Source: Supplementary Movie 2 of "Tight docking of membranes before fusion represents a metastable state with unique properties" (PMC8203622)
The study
The authors use artificial membranes carrying neuronal SNARE proteins (rat sequences, made in bacteria) to study the steps by which two membranes come together before they merge. There are no cells; the round objects are giant unilamellar vesicles (GUVs). Docked pairs are sorted into two classes, loose and tight; in tight docking the membranes are thought to be less than 1 nm apart.

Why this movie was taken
It follows one pair classed as tightly docked; a companion movie follows a loosely docked pair. One GUV has the lipid dye DiD in its membrane (magenta) and an unlabelled, activated Q-SNARE complex (syntaxin-1A and SNAP-25). The other carries the partner SNARE synaptobrevin, labelled with Oregon Green 488 (green); green therefore reports protein, magenta reports lipid. The synaptobrevin is the Δ84 mutant, a one-residue deletion known from earlier work to stall membranes at docking. Single panel, scanning confocal microscope, 150 frames covering 50 s (about 0.33 s per frame if evenly spaced). No clock or scale bar is visible in the frames supplied.

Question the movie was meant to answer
What happens over time to a tightly docked pair, and where are the green and magenta labels as it does?

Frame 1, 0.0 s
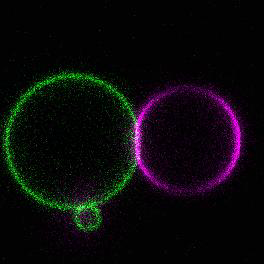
Two giant vesicles are held together here by one half of a SNARE machine each: synaptobrevin in one membrane, the syntaxin-1A/SNAP-25 acceptor complex in the other. In synapses, these proteins zip from their outer ends toward the membranes, pulling vesicle and plasma membrane together and driving fusion. In 100 nm liposomes, Δ84 synaptobrevin still zips far toward the membrane end but leaves the bilayers tightly docked rather than fused (PMC5986196). The experiment asks what a tightly docked pair then does, with Oregon Green reporting the synaptobrevin and DiD the acceptor vesicle's lipid.

At the start, the pair is already docked and unfused. The two membranes meet along a short, slightly flattened patch, suggesting that adhesion is pulling them together against membrane tension. Confocal resolution cannot show the nanometre gap. Away from the patch, DiD has not visibly spread around the synaptobrevin vesicle, nor synaptobrevin around its partner, which argues against extensive lipid mixing or full fusion. Synaptobrevin is not concentrated at the contact; its signal there is weaker than around the rest of its vesicle, by about a third in the lower part, as if protein were partly excluded from the tight patch. The uneven DiD ring probably reflects polarised excitation rather than lipid domains. A small synaptobrevin-bearing vesicle also adheres to, or buds from, the larger one, and a blurred, out-of-focus DiD body lies near the same wall.

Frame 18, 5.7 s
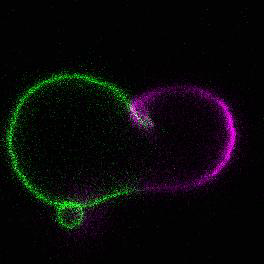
The docked pair has fused: after at least 5.4 s with no visible change in the contact, it opened between two consecutive frames, within about a third of a second. A wide gap now joins the two interiors, and below it the vesicle walls run into one continuous outline. The Δ84 stall is therefore not absolute. DiD signal along the synaptobrevin vesicle stayed flat up to the last docked frame, so no slow lipid mixing came before the opening that this recording can detect.

The contact did not dissolve evenly. A flap carrying both synaptobrevin and DiD remains attached at the upper junction and projects inward, so the opening probably began near the lower edge of the contact, where synaptobrevin was weakest, or tore across to it; motion during the scan could exaggerate this asymmetry. The flap is probably the two bilayers still held together by SNARE complexes. Bending and tension are highest at the rim of an adhesion patch, and docked yeast vacuoles also gather SNAREs at this rim, with contact membrane able to end up inside as fragments (PMC7349313). What triggered the opening is unclear; membrane tension, which raises SNARE fusion efficiency in model membranes (PMC5608890), or light damage could have helped.

Synaptobrevin and DiD still largely occupy their original halves, as expected if the opening widened faster than molecules diffuse over a giant vesicle.

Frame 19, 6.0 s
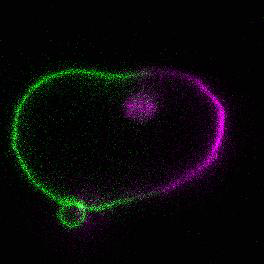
The fused vesicle is relaxing toward one rounded body: within a single frame the upper junction has pulled outward, turning the sharp cleft into a shallow dent. The membrane is probably minimising bending and tension now that the two interiors are joined, slowed mainly by the fluid it must move.

The old contact membrane has not been absorbed into the wall. The flap is gone from the upper junction, and a DiD-rich patch with weaker synaptobrevin signal now sits in the lumen. It is probably the flap, either cut loose at its rim and curling up or seen face-on; faint haze toward the upper wall means it may still be attached. Its weak synaptobrevin signal fits a protein-poor contact, making my earlier idea that SNARE complexes hold the flap together less secure, although its tilt could brighten DiD.

At both seams, synaptobrevin and DiD now overlap over short stretches, consistent with early lateral diffusion through a continuous bilayer. The far poles remain unmixed.

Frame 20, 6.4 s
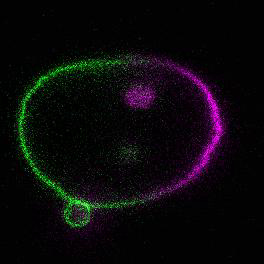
The fused vesicle has nearly finished removing the old neck: the dent at the upper seam has bulged outward, leaving an oval that is slightly shorter and taller. The point at its DiD pole is probably membrane moving while it was being scanned. Tension and bending elasticity probably drive this rounding, as fluid moves in to fill the former cleft.

The DiD-rich remnant persists as a more compact patch and has risen with the upper wall, keeping about the same distance from it. That, and the faint haze between them, fits a remnant still tethered there, although fluid following the wall could also carry a free one. It looks filled rather than ring-like, so a crumpled or face-on sheet and a small out-of-focus vesicle both remain possible. A second, much fainter patch carrying synaptobrevin has appeared deeper in the lumen, perhaps another contact fragment drifting into focus.

Synaptobrevin and DiD overlap slightly farther along both seams, but the poles remain distinct: shape is still relaxing faster than membrane components mix.

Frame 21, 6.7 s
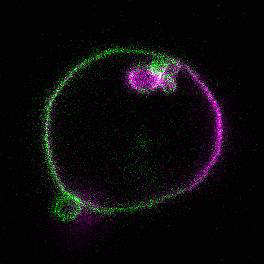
The fused vesicle is now nearly round: its long axis has shortened, mainly as the synaptobrevin-side wall retracted, while the upper wall moved outward. Bending and tension are probably still driving this, with lumenal fluid redistributing.

The remnant has come up against the upper seam and now shows several parts: a DiD-rich lobe outlined as a ring in synaptobrevin, a synaptobrevin-rich lobe reaching the wall, and a small mixed lobe, with both labels overlapping where they meet. It is probably a vesiculated piece of the old contact, still tethered at the seam, that has moved into focus. The DiD-rich lobe fits a protein-poor contact; the synaptobrevin-rich lobe is much brighter than the contact was, so it may hold membrane from elsewhere in the synaptobrevin vesicle.

Both labels have now crossed the vesicle: DiD along the far synaptobrevin-side wall and synaptobrevin at the DiD pole have each risen more than twofold in this one frame, to roughly 40% of the level on their own side. So large a step, after almost no change at the poles in the frames before, is hard to explain by diffusion alone. Membrane flow during rounding could have helped, the vesicle may have turned relative to the optical section, or some time may have gone unrecorded here.

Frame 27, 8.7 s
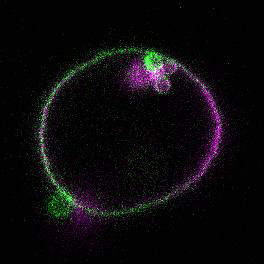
The old contact membrane now looks like a cluster of small vesicles held at the upper seam. A DiD-rich lobe briefly showed a sharp ring-shaped outline, then blurred as it probably left the focal plane; a synaptobrevin-rich vesicle sharpened against the wall, and a small mixed ring stands out at the end. This makes my crumpled or face-on sheet less likely.

The neighbours keep different compositions for about 2 s. An open bilayer connection between bodies this small should let labels mix quickly, so they are probably sealed from one another and held by SNARE pairing or thin tethers. The contact bilayers may have resealed separately, although vesicles already inside a parent GUV cannot be excluded.

The outer wall has nearly stopped changing shape, but mixing continues, now gradually. DiD on the far synaptobrevin-side wall has reached about two thirds of its level at the DiD pole, and synaptobrevin at the DiD pole about half of its level opposite. Single-pass membrane proteins diffuse slightly slower than lipids in other giant vesicles (PMC5579168), and SNARE assembly could slow synaptobrevin further.

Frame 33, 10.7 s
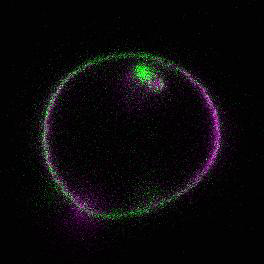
The remnant cluster is coming away from the outer wall while its members stay together. The synaptobrevin-rich body first showed a clear ring, confirming that it is a vesicle. Over the last second it then shifted inward, leaving a narrow dark gap, with the small mixed vesicle still beside it. Direct contact with the seam is therefore not permanent, though a thin or out-of-plane tether could remain. Their persistent difference in label still argues for adhesion without an open membrane connection, probably through SNARE pairs.

The DiD-rich lobe and the small outer synaptobrevin vesicle have faded, but probably by leaving focus rather than by fusing: the parent's cross-section is also slightly smaller and its wall blurrier, as if the pair has shifted axially. The faint synaptobrevin body deep in the lumen has drifted toward the lower wall, so it is probably free.

Mixing in the parent membrane advances slowly. DiD on the far synaptobrevin-side wall is now nearly three quarters as bright as at the DiD pole, while synaptobrevin at the DiD pole is about 60% as bright as on its own side.

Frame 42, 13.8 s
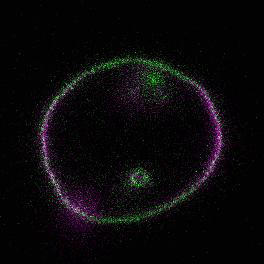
The fused vesicle is homogenising its membrane, while its lumen holds more loose membrane than was evident earlier. Synaptobrevin at the DiD pole is now nearly four fifths as bright as on its own side, and it has filled in along the upper wall between them, as expected for a membrane protein diffusing through one continuous bilayer. DiD is almost equally bright on the two side walls but weak on the membrane between them. Diffusion alone would not leave that gap, so polarised excitation probably hides DiD there: the same orientations were dim in the acceptor vesicle before fusion. The remaining label differences therefore overstate the incompleteness of lipid mixing.

Deep in the lumen, a small vesicle carrying both labels drifts in and out of focus, then resolves into a ring away from the wall. It is probably free. Its mixed membrane fits formation from the old contact, although an origin before fusion remains possible.

The upper cluster did not keep moving away from the wall: it lingered near the seam, then blurred and dimmed. It has probably left focus, since a gradual fade without local brightening of the wall gives no evidence of fusion.

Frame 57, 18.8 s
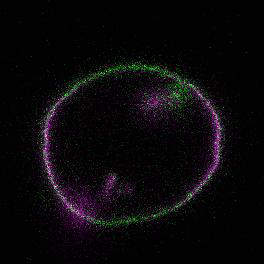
The lower remnant is a larger, articulated membrane structure than the single free vesicle I described. The ring elongates and is joined end to end by a second closed profile carrying both labels. By about 16 s, the second appears as a narrow body reaching the lower wall. This could be two adhering vesicles or a beaded tubule, and contact with the wall does not prove membrane continuity. It then dims to DiD-rich fragments, probably as it rotates or leaves focus; orientation-dependent DiD signal means this need not be protein loss.

The upper cluster survives as paired DiD-rich and synaptobrevin-rich bodies, shifting together along the wall toward the DiD pole. This supports defocus over fusion and stable adhesion without open mixing.

In the parent membrane, both labels overlap along the two side walls, with little further change. The fused vesicle stays oval with a slightly shifting contour. Two spheres of the starting sizes carry about a quarter more area than one sphere of their combined volume needs, so the parent is probably under low tension, which would let remnants persist unabsorbed. Its section is also about 9% wider than such a sphere, as if it has settled flatter along the optical axis, assuming both vesicles were first cut near their equators.

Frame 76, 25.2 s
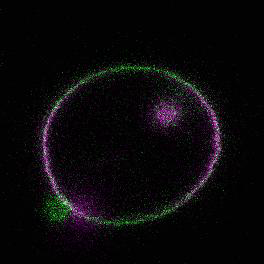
The fused parent has settled: its oval outline and label pattern barely change over 6 s. DiD remains weak along the upper and lower walls while synaptobrevin surrounds the vesicle, which strengthens polarised excitation over unfinished lipid mixing.

The upper cluster is still moving through the focal plane as separate compartments. Its synaptobrevin-rich body brightens beside the DiD-rich lobe and stays distinct until about 22 s, some 15 s after both were first resolved, further supporting adhesion without open membrane continuity. It then fades, and the DiD-rich body sharpens with some synaptobrevin signal. Rotation or axial drift is likelier than fusion, because both bodies dimmed in between. The lower remnant has also left view.

Outside the lower wall, a synaptobrevin vesicle comes into focus, resolves into a ring, then blurs. It lacks obvious DiD although the adjoining parent wall carries it, so it is probably docked rather than an open bud. It is probably the small vesicle present at the start. The blurred DiD-rich body beside it was there before fusion and has kept its place while the parent wall moved past it, so it is probably a separate out-of-plane object, perhaps resting on the chamber.

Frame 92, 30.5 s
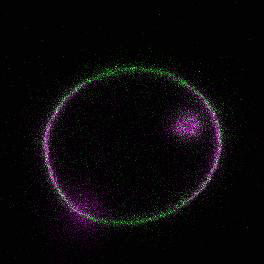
The fused membrane is holding a stable state while the smaller vesicles around it keep moving. The parent's oval outline and label pattern show no clear change; synaptobrevin is now equally bright at both poles, as DiD already was.

The upper remnant has still not been absorbed. Its DiD-rich body nearly vanishes by about 27 s while a faint synaptobrevin haze persists between it and the wall, then brightens again by 30.5 s, closer to the side wall. This recovery supports axial drift or tumbling over fusion. The haze is probably its synaptobrevin-rich partner, still beside it but out of focus.

The outer synaptobrevin vesicle fades by about 28 s, with no local brightening of the parent wall. It probably rolled or drifted out of plane, since the nearby wall stays sharp, though detachment is possible. The blurred DiD-rich body remains in place, so the two are not rigidly linked; it still looks like a separate object above or below this section.

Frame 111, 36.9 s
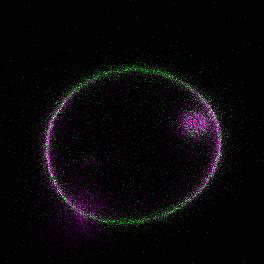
The fused vesicle has reached a lasting end state: its oval outline and label pattern have not visibly changed, while contact remnants still move inside it. The upper remnant dims and recovers twice, then ends brighter and closer to the side wall, its blur now reaching it. Such reversible changes fit thermal tumbling and axial drift. Fusion with the wall would be irreversible, so about 31 s after the pair opened this membrane is still unabsorbed, probably because nothing pulls it into a parent with area to spare.

The remnant now shows both labels over one blurred spot. Its two bodies may be stacked along the optical axis, but they are no longer resolved, so I cannot exclude that they have since mixed.

A tiny body carrying both labels briefly sharpens in the lower lumen, then fades. It is probably a piece of the lower remnant passing through focus. The blurred DiD-rich body by the lower wall has not moved and is probably unrelated to the fusion.

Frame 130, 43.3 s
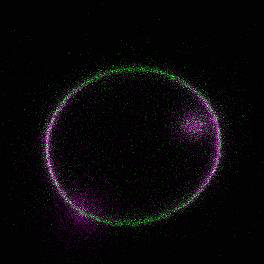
The fused vesicle remains in its end state: its outline and the distribution of synaptobrevin and DiD do not visibly change over these 6 s, so membrane mixing has reached a plateau as far as this optical section can show.

The upper remnant stays unabsorbed about 38 s after the pair opened. It shifts only slightly along the side wall and dims modestly in both labels, without the adjacent wall brightening, which fits slow axial drift better than fusion. Such limited wandering suggests that SNARE pairs or a thin tether hold it near the wall, although the blur hides any contact. The tiny body in the lower lumen disappears after about 38 s, probably by leaving focus, while the separate DiD-rich body by the lower wall stays put.

The parent's contour shows no obvious undulations, so its low tension is inferred only from its surplus area and lasting oval shape.

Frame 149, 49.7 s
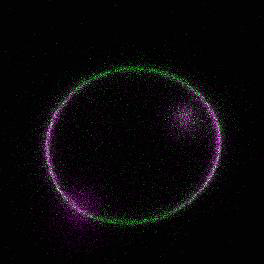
The fused vesicle ends the movie unchanged in outline and label distribution, so its only visible activity is the slow wandering of leftover contact membrane. About 44 s after the pair opened, the upper remnant is still unabsorbed. Its DiD signal drops by about a quarter soon after 43 s and then fluctuates around that lower level, while the spot moves inward and finally slightly upward, with a clearer dark gap from the side wall. Drift out of focus explains this better than absorption, because the spot persists and moved away from the wall as it dimmed. My suggestion that it is tethered to that wall is therefore weaker. It may be free, or it may rest on the sloping membrane above or below this optical section, which would fit its persistent blur. The separate DiD-rich body by the lower wall keeps its place.

Overall, this Δ84 pair was already docked when recording began, stayed so for at least 5.4 s, then fused and mixed its labels, leaving membrane fragments in the lumen. Docking was thus an intermediate that could still fuse rather than a dead end, though one pair cannot show what triggered fusion.

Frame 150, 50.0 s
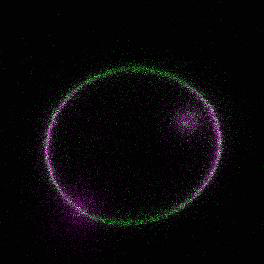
The fused vesicle does not visibly change in this last third of a second: its oval outline stays put, synaptobrevin still surrounds it, and DiD still shows mainly along the two side walls. The upper remnant keeps both labels and makes a small shift back toward the lower part of the lumen, no larger than its earlier jitter. This fits thermal wandering of a small membrane body, and it means the last upward move should not be read as directed, although the remnant remains farther from the side wall than it was at 43 s. The separate DiD-rich body by the lower wall holds its place.

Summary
Synaptobrevin and the syntaxin-1A/SNAP-25 complex zip together to hold two bilayers in contact; the Δ84 deletion is meant to stall this before merger. The pair was already docked and unmixed at 0 s, stayed so for at least 5.4 s, then opened into one vesicle within a single frame, by 5.7 s. A flap at one junction suggests that the opening began near an edge and left the old contact behind. The parent rounded within about 1 s. At 6.0–6.4 s its poles were still unmixed; by 6.7 s both labels had reached the opposite poles. From then on differences between the poles decayed with time constants of about 3.4 s for DiD and 7 s for synaptobrevin, so DiD was even by about 15 s and synaptobrevin by about 27 s.

The jump between 6.4 and 6.7 s is larger than that later decay can explain: membrane flow, turning of the vesicle or unrecorded time could account for it.

Contact-derived bodies persisted inside, mostly drifting through focus without visible absorption. The blurred DiD body by the lower wall predates fusion and stayed fixed while the parent moved, so it is neither fusion debris nor attached.

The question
The movie clearly answers the fate of this pair: it fused. At 0 s, synaptobrevin and DiD kept to their own vesicles, touching only at the contact, where synaptobrevin was weaker than elsewhere, by about a third in the lower part. At 5.7 s, one outline enclosed both interiors. The labels then spread through the parent while the remnant carried both, and the pattern was steady from about 27 s to 50 s. Polarised excitation probably hides DiD along the upper and lower walls: the contrast between orientations was about fourfold both before and after fusion.

The route is only partly answered. DiD in the synaptobrevin vesicle did not rise before opening, whereas in the loosely docked companion movie it rose clearly before that pair opened, so a long-lived lipid-mixing stage during the recorded docking is unlikely here. A hemifused step shorter than a frame, the sub-nanometre gap and the trigger are not resolved, and one pair gives no rate.

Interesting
1. Synaptobrevin-rich and DiD-rich remnant bodies stayed distinct from 6.7 s to about 22 s; the companion pair also left paired bodies in its lumen. The DiD-rich body fits the protein-poor contact, but the synaptobrevin-rich body must hold other or concentrated membrane. I am confident that the labels differ, but not why. Calibrated synaptobrevin density across the contact, with a second lipid dye in the synaptobrevin vesicle, would test this.

2. Synaptobrevin evened out about half as fast as DiD. Single-pass proteins diffuse only slightly slower than lipids in other giant vesicles (PMC5579168), so SNARE assembly with syntaxin may add to the lag. I am moderately sure, because the early jump is unexplained. Photobleaching recovery with and without soluble synaptobrevin fragment blocking the acceptor would separate these.

3. The parent stayed oval, and remnants went unabsorbed for over 40 s. The two starting spheres carry about a quarter more area than one sphere of their combined volume needs, and the section is about 9% wider than that sphere, which suggests a slack vesicle flattened along the optical axis; confinement or adhesion to the chamber could also shape it. I am moderately unsure. Z-stacks, a tension probe and mild osmotic swelling would test whether tension rounds the parent and promotes absorption.

